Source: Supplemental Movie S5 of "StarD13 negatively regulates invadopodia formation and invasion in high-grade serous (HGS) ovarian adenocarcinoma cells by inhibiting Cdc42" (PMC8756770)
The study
The authors deplete StarD13, a protein previously described as a GAP (inactivator) for RhoA and Cdc42, in human ovarian cancer cell lines. They test effects on migration, adhesion, protrusion, invasion and invadopodia, the actin-rich protrusions that degrade matrix.

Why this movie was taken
It belongs to a set of live biosensor movies comparing control and StarD13-depleted cells. SKOV-3 cells received StarD13 siRNA, then a Cdc42 FRET biosensor. Left panel: CFP (donor), displayed green. Right panel: YFP (acceptor), displayed yellow. These single channels show mainly where the biosensor is; Cdc42 activation is judged from the FRET/CFP ratio, which is not shown here. The authors call small dots of biosensor signal potential invadopodia; no separate invadopodia marker is shown. Widefield fluorescence, labelled 60X objective (the methods say 63X). The clock runs from 00:00:00 to 00:02:00, read as 2 min; 13 frames, so about 10 s apart. No scale bar.

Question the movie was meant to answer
Where is the Cdc42 biosensor in a StarD13-depleted cell, and does its distribution change over time?

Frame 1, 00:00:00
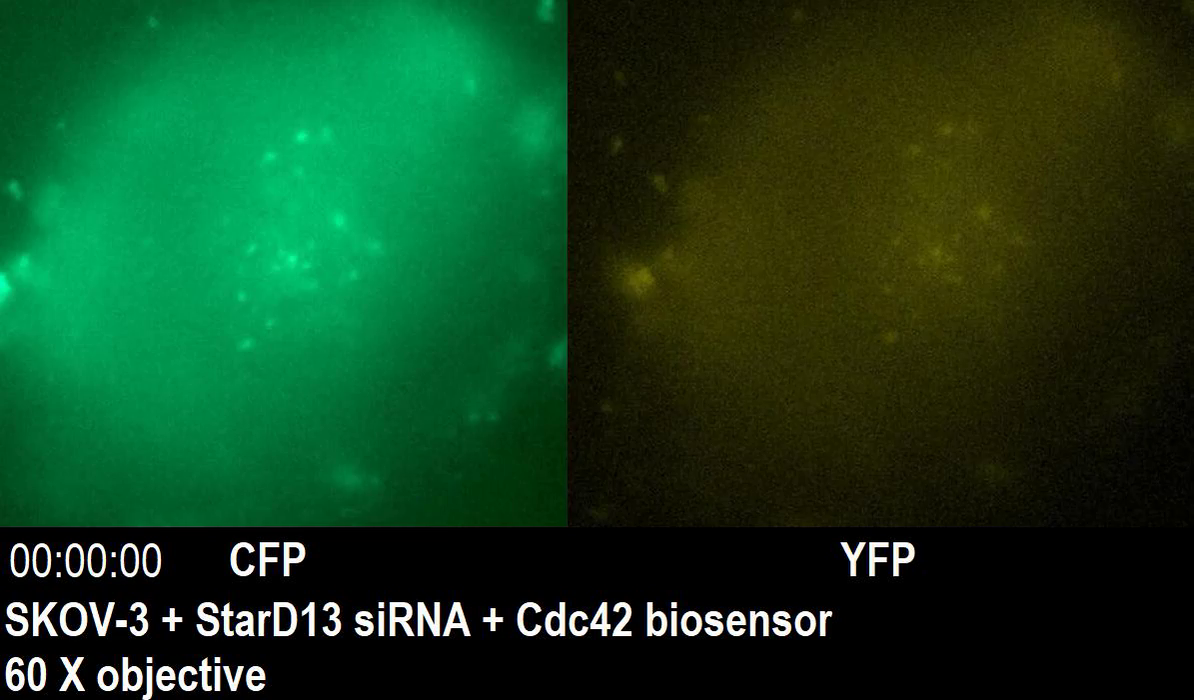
This SKOV-3 ovarian cancer cell is depleted of StarD13, so Cdc42 may be missing one of its brakes. Cdc42 switches between a GTP-bound active form and a GDP-bound inactive form: GEFs load GTP, and GAPs such as StarD13 speed its hydrolysis. From other work, active Cdc42 at the membrane engages N-WASP, which drives Arp2/3 to build the branched actin core of invadopodia, where proteases are delivered to degrade matrix. In lung cancer cells, losing StarD13 raised Cdc42 activity and invadopodia number (PMC7487901). The movie asks where the biosensor sits here and whether that changes over two minutes.

At the start, the cell holds most of its biosensor as a diffuse pool, with widefield blur adding haze from its thickness. It also concentrates biosensor in a loose cluster of small dots within the cell's central region and in a stronger patch at one edge. The brighter dots appear in both CFP and YFP, as expected where intact biosensor accumulates, but this does not show that Cdc42 is active there. Their depth is unknown. They could be invadopodia on the ventral surface, which often form beneath the cell body; endosomes, Golgi-derived vesicles or biosensor aggregates could look the same. Some dots beyond the main haze may be thin protrusions or material outside the cell.

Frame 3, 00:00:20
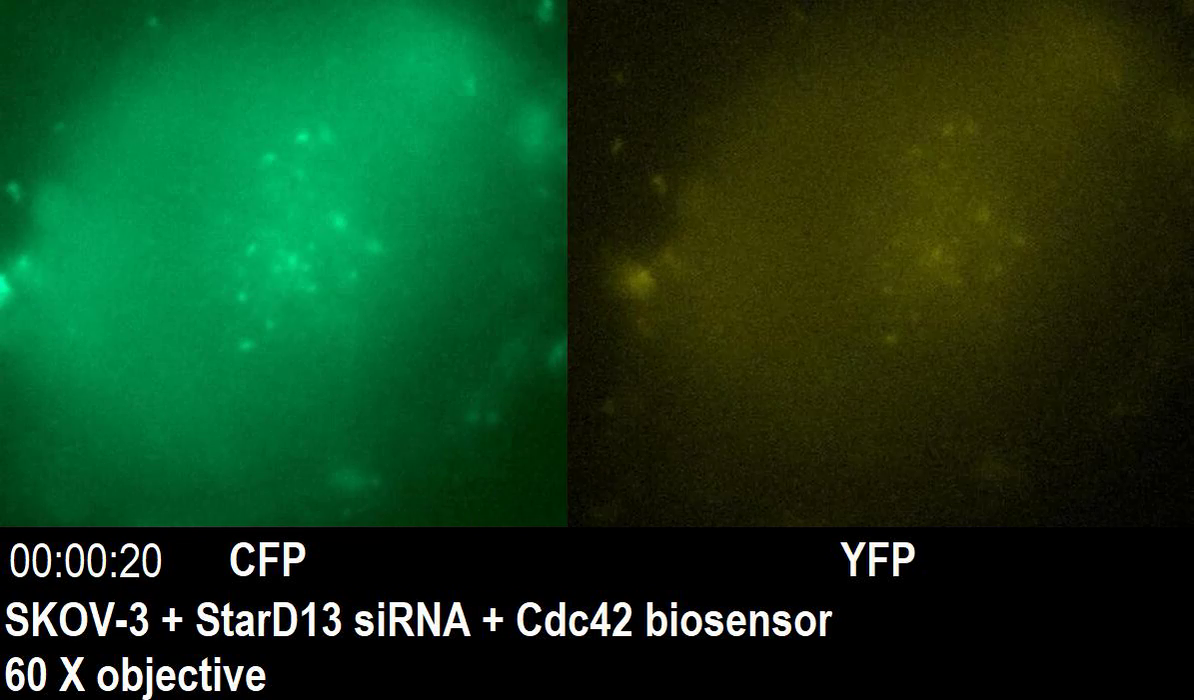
The cell keeps its biosensor clusters in place over these 20 seconds: nearly every central dot can be followed in CFP, with almost no movement relative to its neighbours and no clear appearance or loss. The stronger patch at the cell edge also persists. That stability suits structures anchored to the ventral cortex. In other cells, invadopodia last many minutes (on average 17 to 66 minutes in fibroblasts of two genotypes, PMC5388532), so little turnover is expected in this time. Vesicles carried along microtubules would often have moved visibly by now, which makes fast traffic less likely, but tethered endosomes or biosensor aggregates would stay just as still. Biosensor molecules could still be exchanging within each dot without it moving.

The whole CFP field dims slightly, by about the same amount over the cluster, over the rest of the cell and in the dark area outside it, while most dots stand out as well as before. That points to a change in illumination or background, not to biosensor leaving the diffuse pool or being recruited to the dots, and it says nothing about Cdc42 activation.

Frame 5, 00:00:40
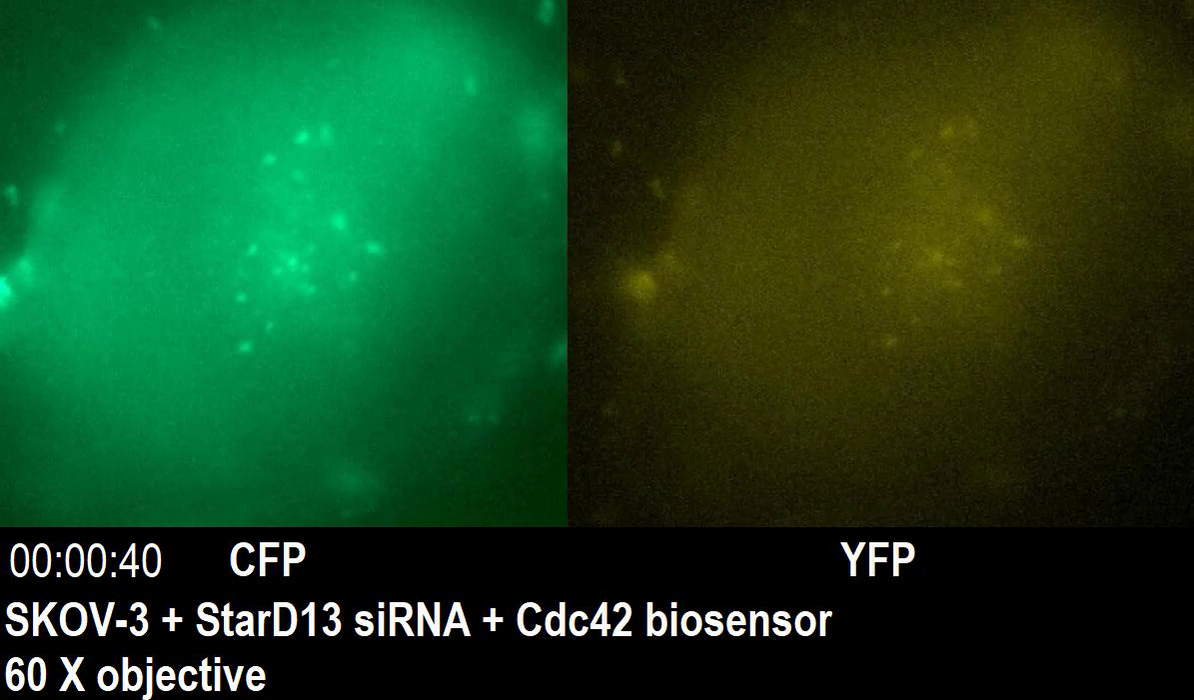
The cell still holds its biosensor in the same places: the central dots keep their arrangement for a further 20 seconds, with no clear gain, loss or directed travel, and the strong patch at the edge persists. The dots and the patch begin to shift together very slightly, as in cell or stage drift. This adds to the case for anchored structures, whether invadopodia, tethered endosomes or aggregates. One dot on the far side of the cluster from the edge patch grows more distinct in CFP and, less steadily, in YFP, and a small dot near the cluster's centre also brightens in CFP. Biosensor could be accumulating there, but dots at slightly different depths coming into focus would look the same.

The diffuse signal, which had dimmed in CFP, returns to its starting level across the whole cell, and the dark area outside recovers partly; YFP rises as well. Progressive bleaching therefore cannot explain the earlier dimming; illumination, background or focus changes are more likely. The cell margin beside the edge patch also looks slightly sharper, perhaps a small membrane adjustment or a focus change, but too little to call protrusion or retraction. None of this reports a change in Cdc42 activity.

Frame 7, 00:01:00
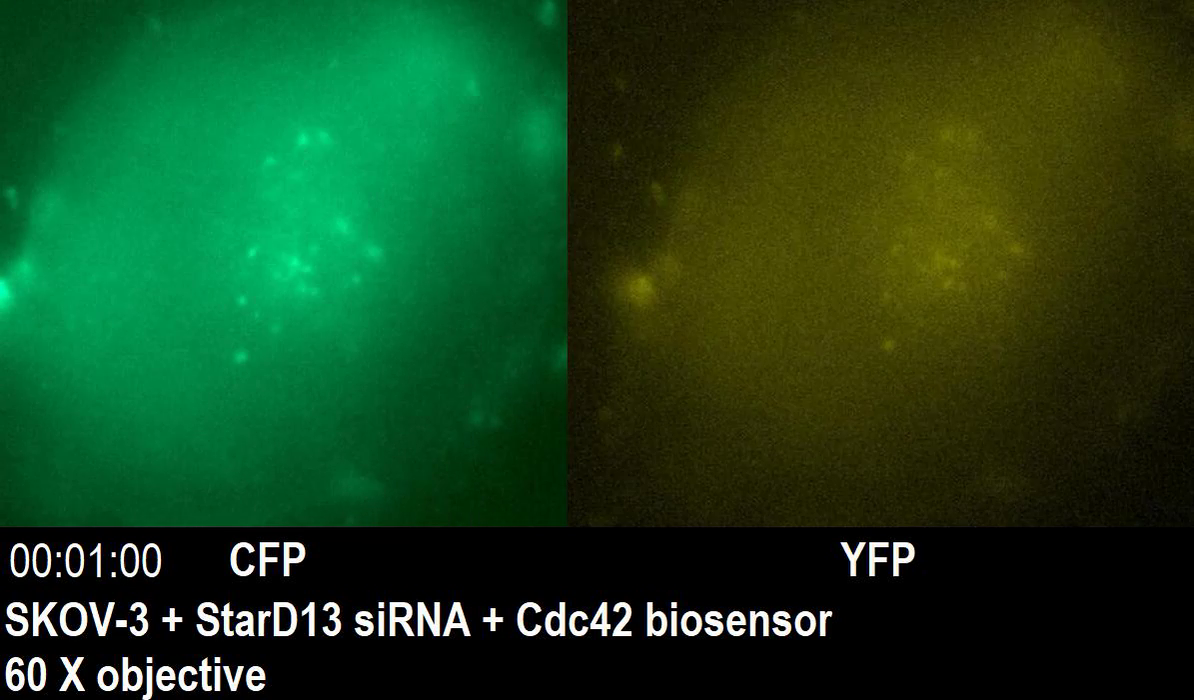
The cell now begins to rearrange its dots, after about 50 seconds in which the pattern hardly changed. Most of the central cluster and the edge patch keep their arrangement, apart from a shared drift. In the last 10-second step, however, the lowest dot at the cluster's rim moves outward in CFP by nearly its own width, its small neighbour moves sideways by somewhat less, and a dot on the far flank shifts too. Unequal shifts like these are not simple drift of the cell or stage.

YFP shows the same outward move one step earlier, and by 00:01:00 it already shows the lowest dot partly back. The YFP picture at 00:00:50 matches the CFP picture at 00:01:00 best, so the two panels are not simultaneous: YFP runs about one step ahead. A FRET/CFP ratio at a moving dot would be unreliable if the channels were paired with such an offset.

My earlier suggestion of anchored structures therefore does not cover every dot: these mobile ones fit loosely tethered endosomes or other vesicles better than matrix-anchored invadopodia, although flexible protrusions remain possible. A faint dot becomes visible near them in CFP, but focus could explain it. A dot on the upper flank softens in both channels, probably by blurring. Diffuse YFP rises while CFP does not, and part of that rise is also present outside the cell, so it is not evidence of altered Cdc42 activity.

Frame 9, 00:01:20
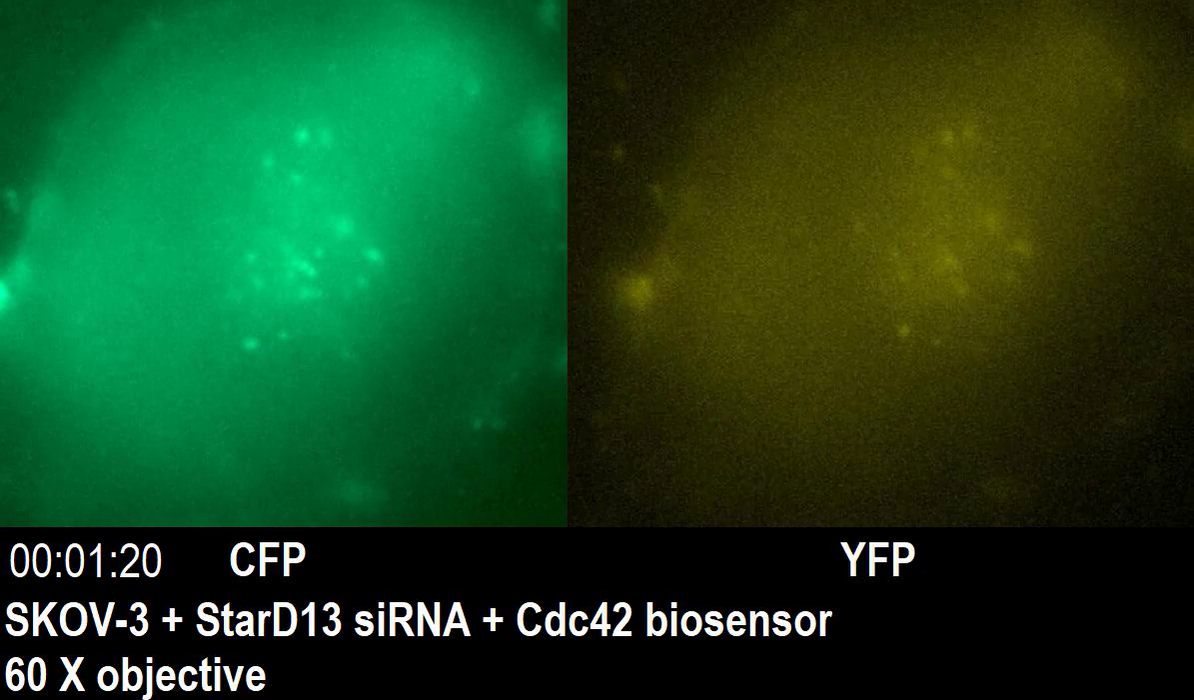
The cell keeps most of its biosensor in the same regions while the dots at the cluster's lower rim continue to rearrange. The lowest dot reverses and moves back toward the cluster in two successive steps, by roughly one and a half times its own width in CFP; YFP, still about one step ahead, shows it farther along the same path. Its nearest neighbour moves outward by about its own width, so drift of the cell or stage cannot explain both. After the earlier outward shift, this reversal fits a tethered endosome or other vesicle, perhaps making short runs on cytoskeletal tracks, better than an invadopodium rooted in matrix. Cortical movement or a flexible protrusion remains possible.

Another rim dot fades from its position; it may have left focus or moved into the cluster. A dot in the upper cluster becomes more distinct in CFP, which could be focus or local accumulation. The edge patch persists, and the margin running away from it sharpens into a thin line in both channels: either the thin edge of the cell is coming into focus or it is flattening. CFP haze brightens without an obvious matching rise in YFP, but the dark area outside the cell brightens as well, so it says nothing reliable about Cdc42 activity.

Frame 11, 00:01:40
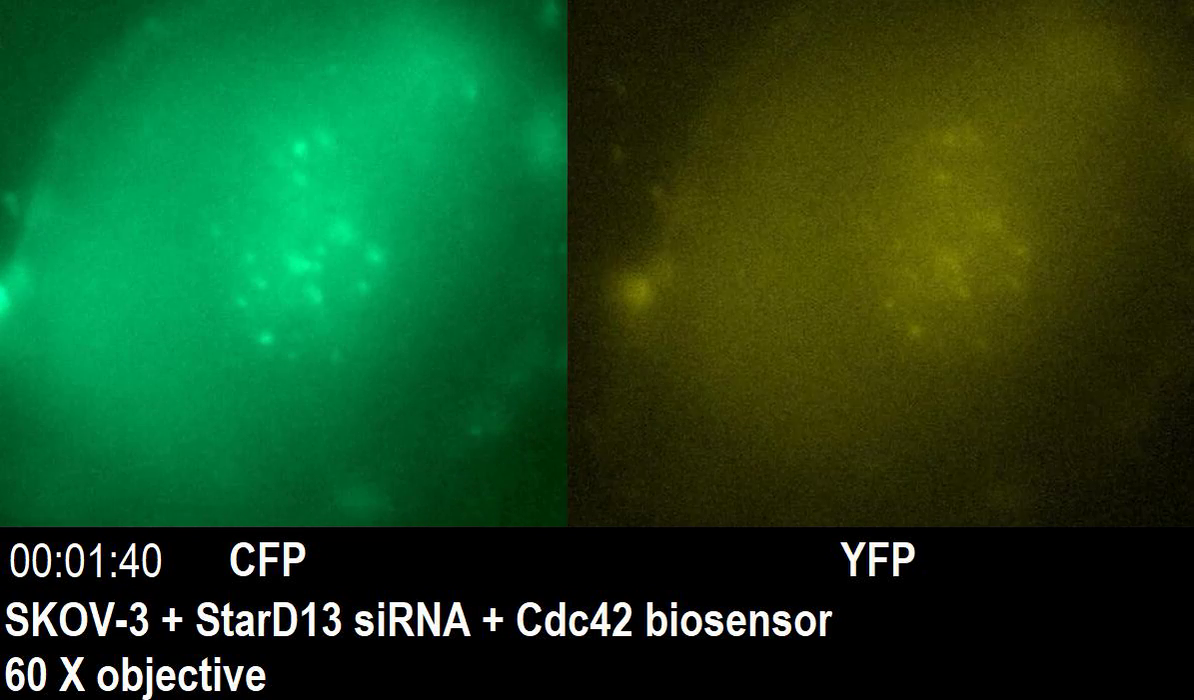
The cell now moves biosensor dots in the upper cluster as well as at the lower rim. The brightest upper dot travels toward the cluster centre in CFP, mostly in the first 10 seconds, going a little under its own width farther than its close neighbour, which shifts little more than the shared drift. YFP shows the same move one step earlier. The lowest dot continues inward in two further steps, by more than its own width and along the same path in both channels, while its small neighbour moves outward and fades. Opposite motions rule out simple drift. The short, uneven steps fit endosomes or other vesicles that intermittently engage motors or are pushed by actin, though flexible protrusions remain possible.

The rim dot that had faded is visible again close to its old position, so it probably went out of focus briefly and was not lost. The central dots also regroup into a tighter clump, perhaps by vesicle crowding, though overlap in depth could mimic this. The edge patch persists. Without an activity ratio or control cell here, this motion cannot be linked to Cdc42 activation or StarD13 loss.

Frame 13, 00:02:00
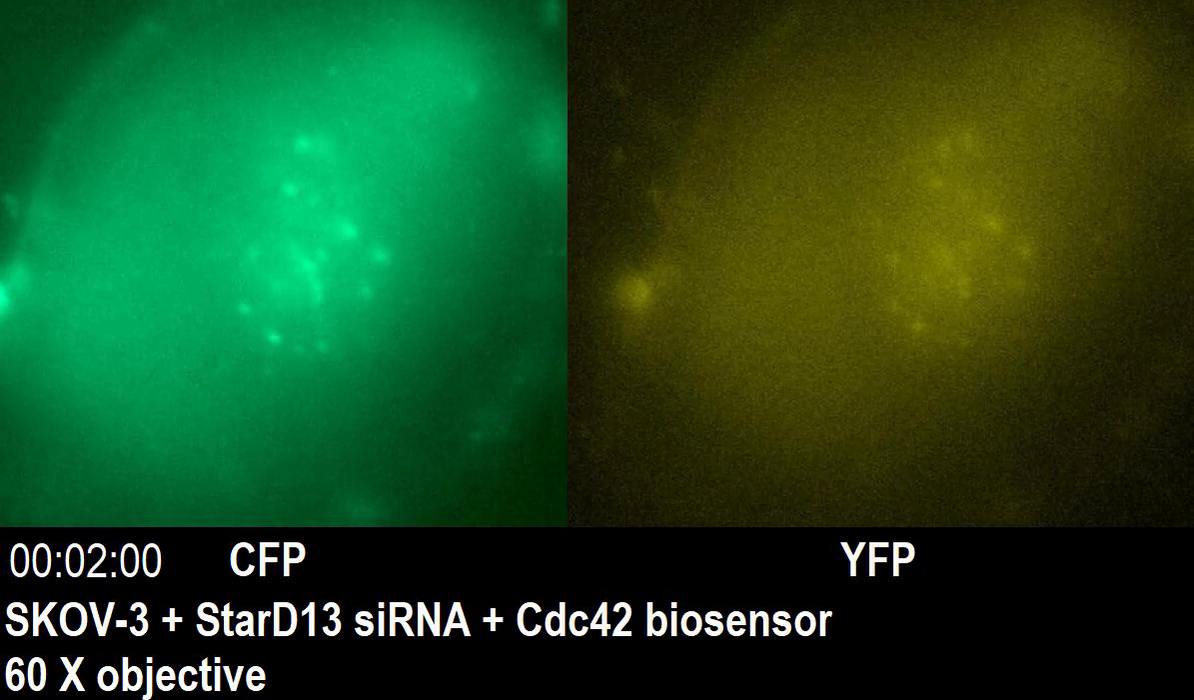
The cell keeps moving individual biosensor dots while holding the cluster and edge patch in the same regions. A dot in the upper cluster moves slightly more than its own width in two steps, toward the lower rim and sideways, while dots on the far flank drift slightly the other way; YFP shows the upper dot's run one step earlier. A faint lower-rim dot moves inward mostly in the second step, and another rim dot shifts outward, then holds. The lowest dot continues inward at about half its previous pace. These independent starts, stops and changes of pace best fit endosomes or vesicles, though the more stable dots could still be invadopodia.

The central clump becomes a short, curved streak in CFP, and a similar but fainter streak appears in YFP one step earlier, so it is unlikely to be camera noise. By the last YFP picture it has broken up again into a patch and a separate double dot. Vesicles may be aligning or briefly forming a tubule, but overlap in depth is equally plausible, so my suggestion of crowding remains unproven.

Over two minutes, then, biosensor distribution changes locally, not globally. Whether Cdc42 activity or StarD13 loss drives this needs ratio images and control cells.

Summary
Cdc42 is a molecular switch: GEFs load it with GTP, and GAPs, reportedly including StarD13, turn it off. In other work, active Cdc42 drives branched actin assembly in invadopodia through N-WASP and Arp2/3 (PMC7487901). This StarD13-depleted SKOV-3 cell keeps three biosensor pools throughout: a diffuse pool, a central cluster of dots and an edge patch. For about 50 seconds the dots hold their arrangement; then they begin to rearrange. By 00:01:00 the lowest dot has shifted outward in CFP; it then reverses and runs inward, about three dot widths in all relative to its start once the shared drift is allowed for, slowing after 00:01:40. Upper dots also move between 00:01:20 and 00:02:00, some opposite to their neighbours, which cell or stage drift cannot explain. The central clump becomes a short streak by the end. Short, uneven runs fit endosomes or other vesicles best; the stationary dots could be invadopodia, tethered vesicles or aggregates. The cluster as a whole neither disperses nor relocates.

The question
The movie answers the question partly. It shows where the biosensor is: the three pools are present at 00:00:00 and still present at 00:02:00, in both channels. The distribution changes locally, as dots shift by about their own width or more after 00:00:50, with no large relocation. It cannot show whether the dots are invadopodia, because there is no actin, cortactin or matrix-degradation signal. It also cannot by itself show where Cdc42 is active. The paper's Movie S6 gives the FRET ratio for a cell with the same dot pattern, evidently this cell: there most visible dots stand above their surroundings after the first frame, the cell rim is highest, and the ratio falls across the cell over the two minutes. In this movie YFP runs about one 10-second step ahead of CFP, so ratios at moving dots could be wrong if the same frames were paired. A control cell (Movie S3) also has central dots, and they rearrange from its first frames, so dot movement is not specific to StarD13 loss; one cell of each cannot show a difference in rate. Ten-second sampling could miss faster events.

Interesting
First, the cell's dots go from nearly still to mobile at about 00:00:50 to 00:01:00. I am confident that some dots move independently, but unsure of their identity or of what starts the movement; vesicles freed from tethers, or vesicles alongside anchored structures, are possible. Imaging with Rab5, Rab7 and cortactin markers on fluorescent gelatin, then adding nocodazole, would separate these possibilities.

Second, the central clump becomes a curved streak in the last CFP picture and one step earlier in YFP, then appears to break up in YFP. Vesicles may be aligning or forming a brief tubule; in other cells Cdc42 with N-WASP and Toca-1 shapes membrane tubules and motile vesicles (PMC2921345). The streak itself is probably real, but its identity is uncertain, since dots overlapping in depth look the same; fast confocal stacks with a membrane marker would test it.

Third, diffuse YFP rises by more than half between 00:00:00 and 00:02:00 on the displayed scale, over the whole cell and slightly outside it, while CFP fluctuates and ends only a little higher. Some peripheral dots fade and the upper margin becomes sharper. In the control cell both channels dim instead. More biosensor in the focal plane, cell-shape change, or focus and illumination changes could each contribute, and a YFP rise alone is not Cdc42 activation; the ratio in Movie S6 falls. Focus-locked, registered ratio imaging with a volume marker and an inactive biosensor would distinguish them.

